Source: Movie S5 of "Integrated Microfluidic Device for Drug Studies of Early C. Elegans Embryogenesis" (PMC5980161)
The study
The authors build a microfluidic chip that squeezes early embryos out of gravid C. elegans adults, holds each one in a microtrap for time-lapse imaging, and lets drugs be flowed in and washed out.

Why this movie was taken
It is the drug test of the chip. One embryo, made drug-permeable by perm-1(RNAi), sits in a microtrap. Cytochalasin-D, an inhibitor of actin polymerization (10 µM in meiosis buffer + 0.1% DMSO), is delivered at the 2-cell stage from 12:00 to 24:00 min, then washed out within about 3 min. Left panel: brightfield, with trap walls visible. Right panel: wide-field fluorescence of the same embryo; cyan is GFP::PH (cell membranes), red is mCherry::histone-H2B (chromatin). 63×/1.2 objective. The printed clock is in min:s, with 0 at the first metaphase; it runs from -2:30 to 42:00, about 1.5 min per frame. No scale bar is visible in the frames supplied.

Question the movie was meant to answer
What do the membranes and chromatin of an early embryo do before, during and after a timed exposure to the drug?

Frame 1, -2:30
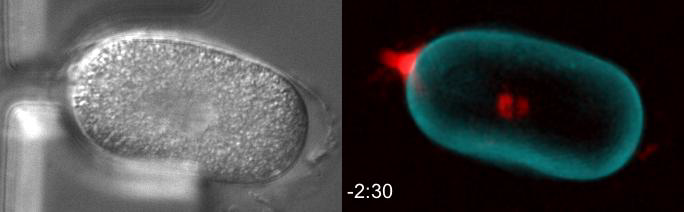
The system is a one-cell C. elegans embryo shortly before its first division. Two machineries normally act in sequence. A microtubule spindle separates the chromosomes, then a cortical ring of actin and myosin pulls the plasma membrane inward between them. In this species the first division is unequal, giving a larger anterior AB cell and a smaller posterior P1. GFP::PH binds phosphoinositide lipids and so reports the plasma membrane, while mCherry::H2B reports chromatin. Depleting PERM-1 leaves the eggshell's permeability barrier defective, so cytochalasin D can enter. Given at the 2-cell stage, the drug asks what the next divisions do when actin cannot polymerize, and whether they recover after washout. Spindles should be largely spared, so chromosome cycles may continue while furrows fail; in other work latrunculin A, another actin inhibitor, blocked furrowing in perm-1 zygotes without blocking nuclear division [PMC3173474].

For now the zygote is undrugged and in late prophase or prometaphase. GFP::PH traces one smooth, unbroken outline with no furrow. Two compact H2B masses lie side by side near the cell centre, most likely the maternal and paternal chromosome sets of pronuclei that have already met. They have not yet merged onto one metaphase plate, which fits a clock 2.5 min before metaphase. In brightfield, yolk granules are excluded from a clearer central zone, where the pronuclei and forming spindle should sit. The H2B-channel signal capping one end probably includes a polar body, because the vehicle-treated embryo (Movie S4) carries a body labelled for both membrane and histone at its anterior tip; part of it may be maternal debris.

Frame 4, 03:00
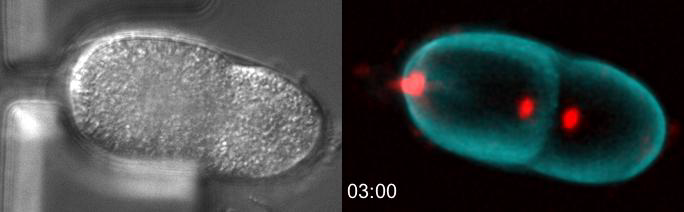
The zygote has completed chromosome segregation and is dividing unequally, before any drug. At 00:00 the two H2B masses had come together into one broad, still slightly bipartite mass. By 01:30 it had split into two compact sets with no clear furrow, and by 03:00 the sets lay farther apart with a GFP::PH partition between them. So anaphase came first and most ingression fell within one 1.5 min step.

The chromatin also shifted off-centre as it separated, and the furrow formed there, leaving a larger cell (AB) and a smaller one (P1). In other work, dynein-linked cortical forces pull the spindle toward the posterior, and the spindle then signals RhoA to assemble the actomyosin ring. Neither is labelled here. P1 bulges toward the free end, probably as ring constriction displaces cytoplasm into space within the eggshell. Wide-field blur leaves final ring closure unproven, but this is the control furrow for the drug test. The extra H2B-channel signal lies at AB's end, as expected of a polar body.

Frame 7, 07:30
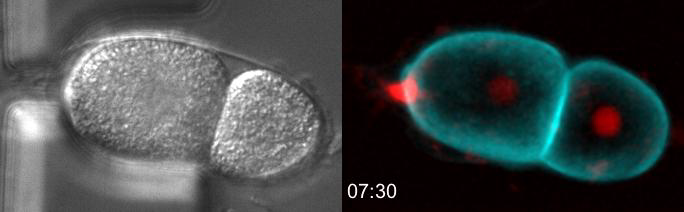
Both daughters have left mitosis and entered interphase, still before any drug. By 04:30 the compact H2B sets had become rounder, larger and dimmer, as expected when chromosomes decondense inside re-formed nuclei and the histone spreads through more volume. The nuclei started close to the new partition, then moved away from it toward the middle of AB and P1 by 07:30. In other work, dynein and microtubules attached to the centrosomes centre nuclei in this way; that is likely here, though neither is labelled. P1's nucleus also enlarged and brightened while AB's dimmed, but wide-field focus could explain the brightness difference.

GFP::PH now marks a sharp, continuous AB–P1 boundary, brighter than the outer surface probably because two apposed membranes are seen edge-on. It straightened from a slight S-curve, suggesting that the contact settled as the cells relaxed. This makes complete furrow closure much more likely, although final abscission is not resolved.

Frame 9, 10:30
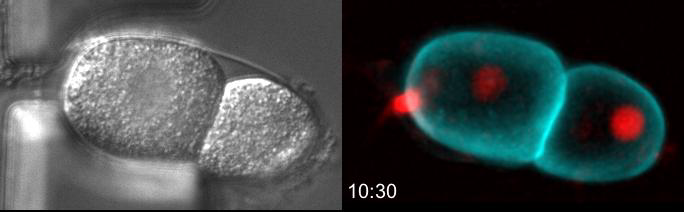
AB and P1 are completing their short first cell cycle and getting ready to divide again, still before any drug. Both nuclei have grown and gained H2B signal, as expected if they import histone while replicating DNA, although focus could contribute. AB's chromatin now looks mottled while P1's stays smooth. This probably marks early prophase condensation in AB, which normally enters mitosis about two minutes before P1. Both nuclei remain round, with no sign of envelope breakdown.

AB's nucleus now sits near mid-cell in a clearer granule-free zone, but P1's has moved past the centre toward the posterior cortex. Unequal microtubule pulling could explain this. In other work, P1's nucleus-centrosome complex later moves anteriorly and rotates.

AB bulges into P1 and the boundary has tilted and curved, so my earlier view that the contact had settled was premature. Changing cortical tension is a likely cause, implying an active actomyosin cortex just before cytochalasin arrives.

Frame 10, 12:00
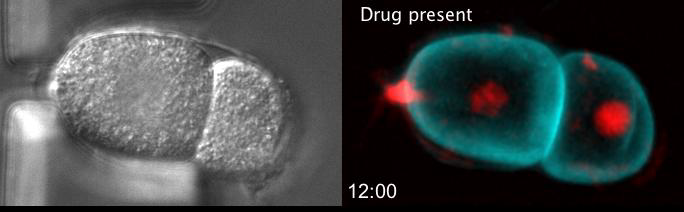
AB is moving deeper into mitosis as cytochalasin D reaches the embryo, while P1 lags. AB's H2B signal has changed from a mottled disc to a tighter, clumpy, irregular mass, consistent with condensing chromosomes in late prophase or prometaphase. P1's nucleus remains round and smooth. This strengthens the reading of AB-before-P1 asynchrony, and AB will probably attempt its furrow with actin assembly already inhibited.

P1 has become shorter and blunter, and AB's contact surface now bows smoothly into it. P1's nucleus lies closer to AB, but mostly because the cell shortened, so this is not good evidence of the normal anterior migration. A faint GFP::PH arc has appeared between that nucleus and the posterior surface. It could be a membrane fold or indentation, or a blurred second contour from movement during imaging.

The embryo also moved farther into the trap, so flow from the solution change is a likely cause. Cortical weakening cannot be excluded, but no drug effect is established yet.

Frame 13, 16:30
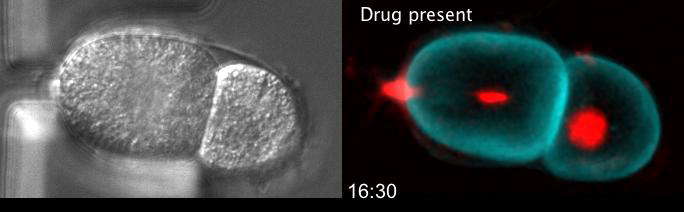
AB has assembled its second-division metaphase plate with cytochalasin D present, which fits a microtubule spindle that works without new actin assembly. Its H2B stayed in loose clumps until 15:00, then drew into one thin bar by 16:30. The earlier state was therefore probably prophase rather than prometaphase at 12:00. The bar lies along the embryo's long axis, implying AB's usual transverse spindle. The timing is also normal: in the vehicle control (Movie S4), AB's chromosomes gather at about 16:00. The absence of a furrow says nothing yet about the drug, since furrowing follows anaphase.

P1 still lags: its H2B has brightened and looks slightly lumpy, suggesting early condensation. Its nucleus moved toward AB, mostly between 12:00 and 15:00, then stopped near the contact. This now does support anterior migration. In other work the accompanying rotation needs microtubules and is sensitive to cytochalasin D; here the unlabelled centrosomes leave rotation unknown, and the drug may not yet have fully acted. A small GFP::PH spot beside the nucleus's posterior face at 15:00 might be vesicles gathered at a centrosome, but that is a guess.

P1 also regained its rounded outline. The membrane arc moved out toward the posterior surface and faded, staying faintly visible at 13:30 and 15:00. This gradual recovery favours a flow disturbance over a lasting drug effect.

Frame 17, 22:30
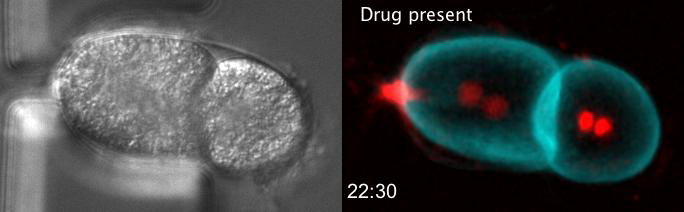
AB has completed nuclear division without cytokinesis, the first clear effect expected of cytochalasin D. Its metaphase bar split transversely by 18:00, the sets moved farther apart by 19:30, and by 21:00 they were rounding and dimming into two nuclei. No GFP::PH furrow separates them at 22:30, although the undrugged zygote had a partition within 3 min of metaphase. In the vehicle control (Movie S4), AB also split its chromosomes by 18:00 but was deeply furrowed by 20:00. Microtubules can therefore still segregate chromosomes and mitotic exit proceeds, while the actomyosin ring has probably failed.

The AB axis skewed too, but so does the control's, by a broadly similar amount, so the skew is not a sign of failed cytokinesis. In other work it depends on a functional actomyosin cortex [PMC7394549], so some cortical activity may remain, or another force may turn the spindle. AB's nuclei ended slightly closer, whereas the control's kept moving apart, plausibly because no membrane holds these two apart.

P1 followed: its chromosomes gathered by 19:30, compacted by 21:00 and split by 22:30, about 4.5 min after AB, close to the control's 4 min lag. They separated along the embryo's long axis, so P1's spindle orientation was probably achieved despite the drug. It is too early to judge P1's furrow.

The contact reversed from 21:00, with P1 now bulging into AB. AB probably softened on leaving mitosis while P1 stayed stiffer, though residual cortical actin in P1 is a guess.

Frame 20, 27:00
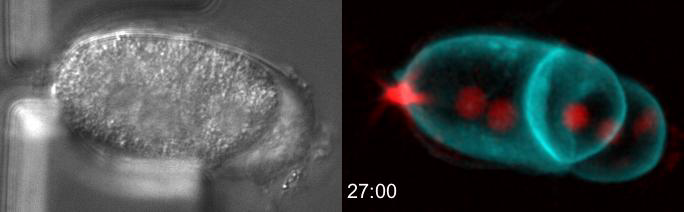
P1 has also left mitosis without an on-time furrow, and a membrane boundary appears in it only as the drug is removed. Its two chromosome sets stayed close at 24:00, then swelled into touching nuclei by 25:30, with no partition 3 min after they were first seen apart. In the vehicle control (Movie S4), P1 was partitioned within 2 min of its sets being seen apart. AB's paired nuclei have enlarged and still share one cytoplasm, so its failed cytokinesis has persisted into interphase.

The drug label disappears at 27:00, and P1 changes abruptly in the same step. GFP::PH outlines a rounded compartment beside AB and an overlapping posterior lobe, and the P1 nuclei are no longer touching: one lies inside the rounded compartment and the other where the two outlines overlap. In brightfield, the granular cytoplasm ends near the inner contour, with a paler lobe beyond, as if the posterior part lay at another depth. Late cytokinesis as actin recovers is the most likely reading, with a tilted division axis. Membrane outpocketing or displacement of P1 by washout flow remains possible, since a transient arc accompanied drug arrival. A third, dimmer H2B spot near the posterior surface is apart from both nuclei and probably debris or a polar body rather than chromatin of P1.

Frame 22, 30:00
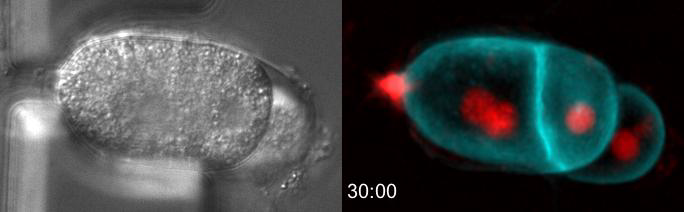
P1 has probably completed a late cytokinesis after washout, giving EMS beside AB and P2 at the posterior. The GFP::PH boundary that appeared by 27:00 persists through 30:00, with one round nucleus on each side, and brightfield shows a sharper cleft there. The two nuclei have also moved well apart, as they had not done during anaphase. A faint H2B smear persists beside P2's nucleus near the posterior surface; it is probably the same separate body as before and not a third nucleus. Recovering actin probably rebuilt a ring while P1 could still furrow; full closure remains unproven.

AB stays undivided, probably because its cytokinesis window closed before the drug left. Its two nuclei have drawn together, overlapping by 30:00, and their H2B is now brighter and mottled, suggesting prophase. Chromosome cycles thus continue despite failed cytokinesis, whereas EMS's H2B stays smooth.

EMS bulged into AB until 28:30, but by 30:00 their contact had nearly straightened. As before AB's last mitosis, rising AB cortical tension could explain this, consistent with actin recovery.

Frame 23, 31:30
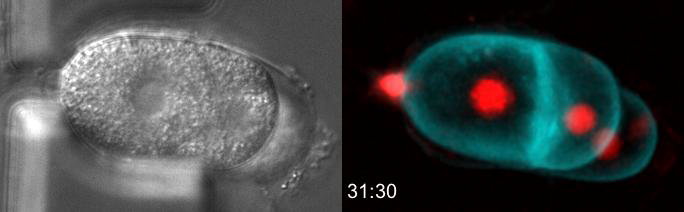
AB's two chromosome complements now occupy one place, probably as the cell nears mitosis with doubled DNA. At 30:00 its H2B formed two overlapping, mottled masses; it is now one compact, much brighter, slightly knobbly mass, with a single smooth round zone among the granules in brightfield. The summed H2B signal is about what both nuclei held together at 30:00, so neither set has been lost from view. The smooth-edged zone suggests that nuclear envelopes are still largely intact, so the two nuclei are most likely pressed together or stacked in depth; pooling on a shared spindle seen end-on is less likely. With two nuclei's worth of centrosomes likely in one cytoplasm, a multipolar spindle is possible; neither spindle nor poles are labelled.

Stacking is credible because the embryo or its cells seem to have shifted in depth. The AB–EMS contact turned from a sharp line into a broad band, as expected of a tilted membrane, and P2 now overlaps EMS more, its nucleus lying across their border. The straightened contact at 30:00 is thus weaker evidence for AB tension than I suggested.

EMS keeps a smooth, round nucleus, so it lags AB.

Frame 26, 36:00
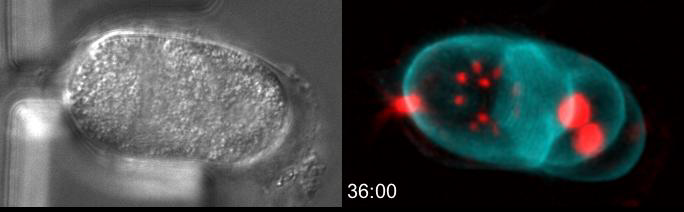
AB has entered a disordered anaphase, probably on a multipolar spindle. Its single chromatin mass broke into irregular, armed clumps by 33:00, formed a branched cluster at 34:30, then abruptly scattered into about ten small masses by 36:00, with faint ones overlapped by the tilted contact membrane. Failed cytokinesis would have left doubled chromosomes and two nuclei's worth of centrosomes together, so several poles could pull them apart; poles are unlabelled. Thus washout does not undo the missed division. It did not delay the next one either: AB's daughters in the vehicle control (Movie S4) also reach anaphase at about 36:00.

As AB progressed through mitosis it bowed into its neighbour, consistent with tension returning to its cortex. By 36:00 the contact became angular and broad, but no clear AB furrow is established.

The P2 nucleus has slid inside the EMS outline and touches the EMS nucleus, leaving the posterior lobe with only the faint, separate H2B smear. The closed EMS contour and the posterior contour both persist, and P2 is out of focus in brightfield, so P2 most likely lies partly above or below EMS in a flattened view; a shared cytoplasm cannot be strictly excluded. Both nuclei enlarged and brightened, still in interphase or early prophase.

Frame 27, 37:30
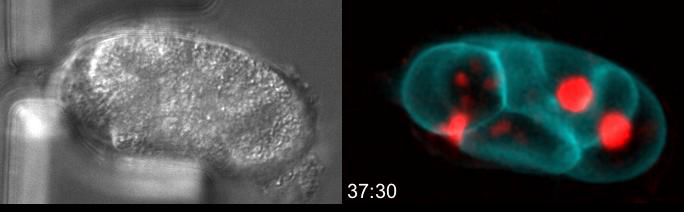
AB is now cleaving into several compartments, direct evidence that its contractile cortex works again after washout. At 36:00 its scattered chromosomes had no clear partition. Within 1.5 min, GFP::PH outlines a rounded anterior compartment with several unequal H2B masses and a wedge-shaped one beside it with fainter masses. A notch in the granular cytoplasm in brightfield marks their junction. A multipolar anaphase would set up several furrow zones, since spindle signals position RhoA activity, so the products are probably aneuploid. Complete closure is unproven, and a third AB-derived compartment between these and the posterior nuclei is possible.

The probable polar body moved from AB's tip to this junction. The vehicle control's does the same when AB first divides into ABa and ABp (Movie S4, 20:00), so the furrowing surface probably carries it inward, and AB's late cleavage resembles the division it missed. The embryo may also have rolled.

The EMS and P2 nuclei have moved well apart, still round and not in mitosis. P2's nucleus now lies in the posterior compartment, with a membrane contour between or over the two, as expected if P2 had only been overlapping EMS in depth.

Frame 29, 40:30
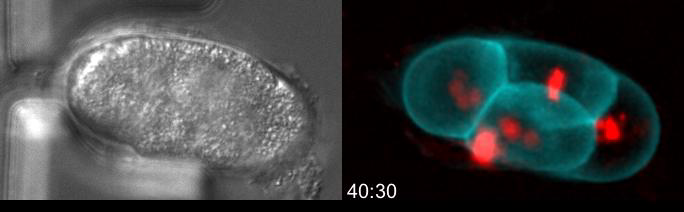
The two P1-derived cells have entered mitosis, each in its own membrane compartment, which confirms that P1's late cytokinesis after washout separated them. EMS kept a smooth round nucleus until 39:00, then formed a compact bar by 40:30, so envelope breakdown and chromosome congression fell mostly within 1.5 min. The bar lies across the embryo's long axis, implying a spindle along it, as is usual for EMS. P2's nucleus was already angular at 39:00 and is now an irregular cluster with a small outlying spot, probably prometaphase with an unaligned chromosome; the faint posterior smear is separate and has hardly moved since washout.

AB's two products persist with a sharp GFP::PH boundary, and the wedge-shaped one has rounded up, so their cleavage is probably complete. Each holds several small, unequal H2B masses, now blurrier and rounder, consistent with micronuclei forming as mitosis ends. The inner contour I considered a third AB compartment has narrowed against the anterior product, so it was probably a tilted contact.

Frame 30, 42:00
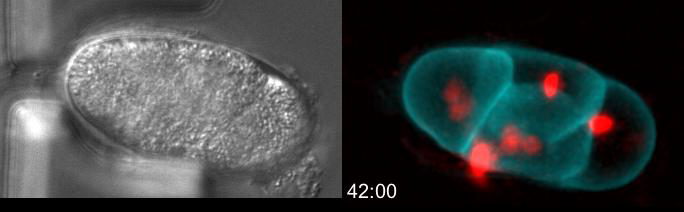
The AB-derived cells are leaving mitosis while both P1-derived cells hold their chromosomes condensed. The anterior AB product keeps its blurred lobes, and the other's H2B masses have swelled into rounder, touching bodies, further supporting multiple micronuclei per cell. The second cell has lost its domed outline, its contact with the anterior cell has straightened, and the surface notch in brightfield has smoothed. Cortical tension probably fell at mitotic exit, though tilt may exaggerate the change.

EMS remains at metaphase, its bar slightly more compact. P2's scattered chromosomes have drawn into one tight mass, probably its metaphase plate; the faint posterior smear remains where it was, so it is probably extracellular debris or a polar body. In the vehicle control (Movie S4), EMS splits its chromosomes by 40:00 and P2 only by 46:00. Here EMS is late by at least 2 min while P2 is on time or slightly early, so the near-synchrony may reflect P1's period of shared cytoplasm.

The movie ends with a four-cell, diamond-like arrangement, whereas the control has already divided both AB daughters and EMS by this clock. Washout restored cleavage, and AB's chromosome cycle kept normal time, but the missed division left AB a cell generation behind and its products probably aneuploid.

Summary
An early *C. elegans* embryo couples two machineries: a microtubule spindle segregates chromosomes, then an actomyosin ring divides the cell. Before drug, the zygote coupled them normally. H2B split by 01:30, and a membrane partition made a larger AB and smaller P1 by 03:00. Nuclei re-formed, and AB's chromatin began condensing first (10:30–12:00).

In cytochalasin D (12:00–24:00), chromosome cycles continued. AB's chromosomes aligned at 16:30 and separated by 18:00, and P1's separated by 22:30, but neither cell formed a partition on time. AB stayed binucleate.

After washout, a boundary appeared in P1 by 27:00, giving EMS and P2. P2 overlapped EMS in depth from 31:30 to 36:00, but by 40:30 their chromatin clearly occupied separate compartments. AB's two chromosome complements came together by 31:30 and scattered into about ten masses by 36:00. AB then cleaved from 37:30 into at least two cells with several H2B masses each. At 42:00 these cells were leaving mitosis, while EMS and P2 chromosomes remained condensed.

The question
The movie answers most of it. Before drug, membrane and chromatin division are coupled (01:30–03:00). During exposure they uncouple: chromatin condenses, aligns, separates and decondenses (16:30–25:30), while GFP::PH shows no furrow between AB's sets at 22:30 or P1's at 25:30. After washout, membrane partitioning resumes (27:00 in P1, 37:30 in AB), but AB's missed division is followed by abnormal segregation (36:00).

The study's vehicle embryo (0.1% DMSO, Movie S4) is a useful control. Its AB chromosomes split at the same clock (18:00) but AB is deeply furrowed by 20:00, and P1 is partitioned within 2 min of its chromosomes being seen apart. Thus the furrows, not the chromosome cycles, are what the drug-treated embryo lacks. Limits remain: each condition is one embryo on a separate recording, sampling is 1.5–2 min, actin is unlabelled, and the information available does not say whether the control was *perm-1(RNAi)*. Wide-field blur and tilt obscure when furrows closed. The evidence supports reversible cytokinesis failure but does not prove actin loss as its cause.

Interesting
First, P1 apparently cleaved at about 27:00, at least 3 min after its chromosomes separated, whereas AB, about 9 min past separation, waited until its next mitosis. Cells may retain furrowing competence for only a few minutes. Confidence is moderate, because washout timing and closure are poorly resolved. Vary washout time while imaging myosin (NMY-2), an active-RhoA reporter and tubulin.

Second, AB's chromosomes scattered into many masses, yet only two products are clear. AB reached this anaphase at the same clock as the control's AB daughters (36:00), so the missed cytokinesis did not delay the chromosome cycle. Inherited extra centrosomes could build a multipolar spindle, with only some spindle zones furrowing. Multipolarity and multiple micronuclei are fairly likely; aneuploidy is inferred. Label centrosomes and tubulin, image in 3D, and count chromosomes by FISH.

Third, EMS and P2 reached compact, metaphase-like chromatin within about 1.5 min of each other, whereas in the control EMS splits by 40:00 and P2 by 46:00. Here EMS is late (still unsplit at 42:00) and P2 on time or slightly early. P1's period of undivided cytoplasm may have equalized cell-cycle regulators or blurred polarity. Confidence is low with one embryo. Measure PLK-1, MEX-5 and PIE-1 in both cells after timed washouts, against vehicle-treated *perm-1* controls.

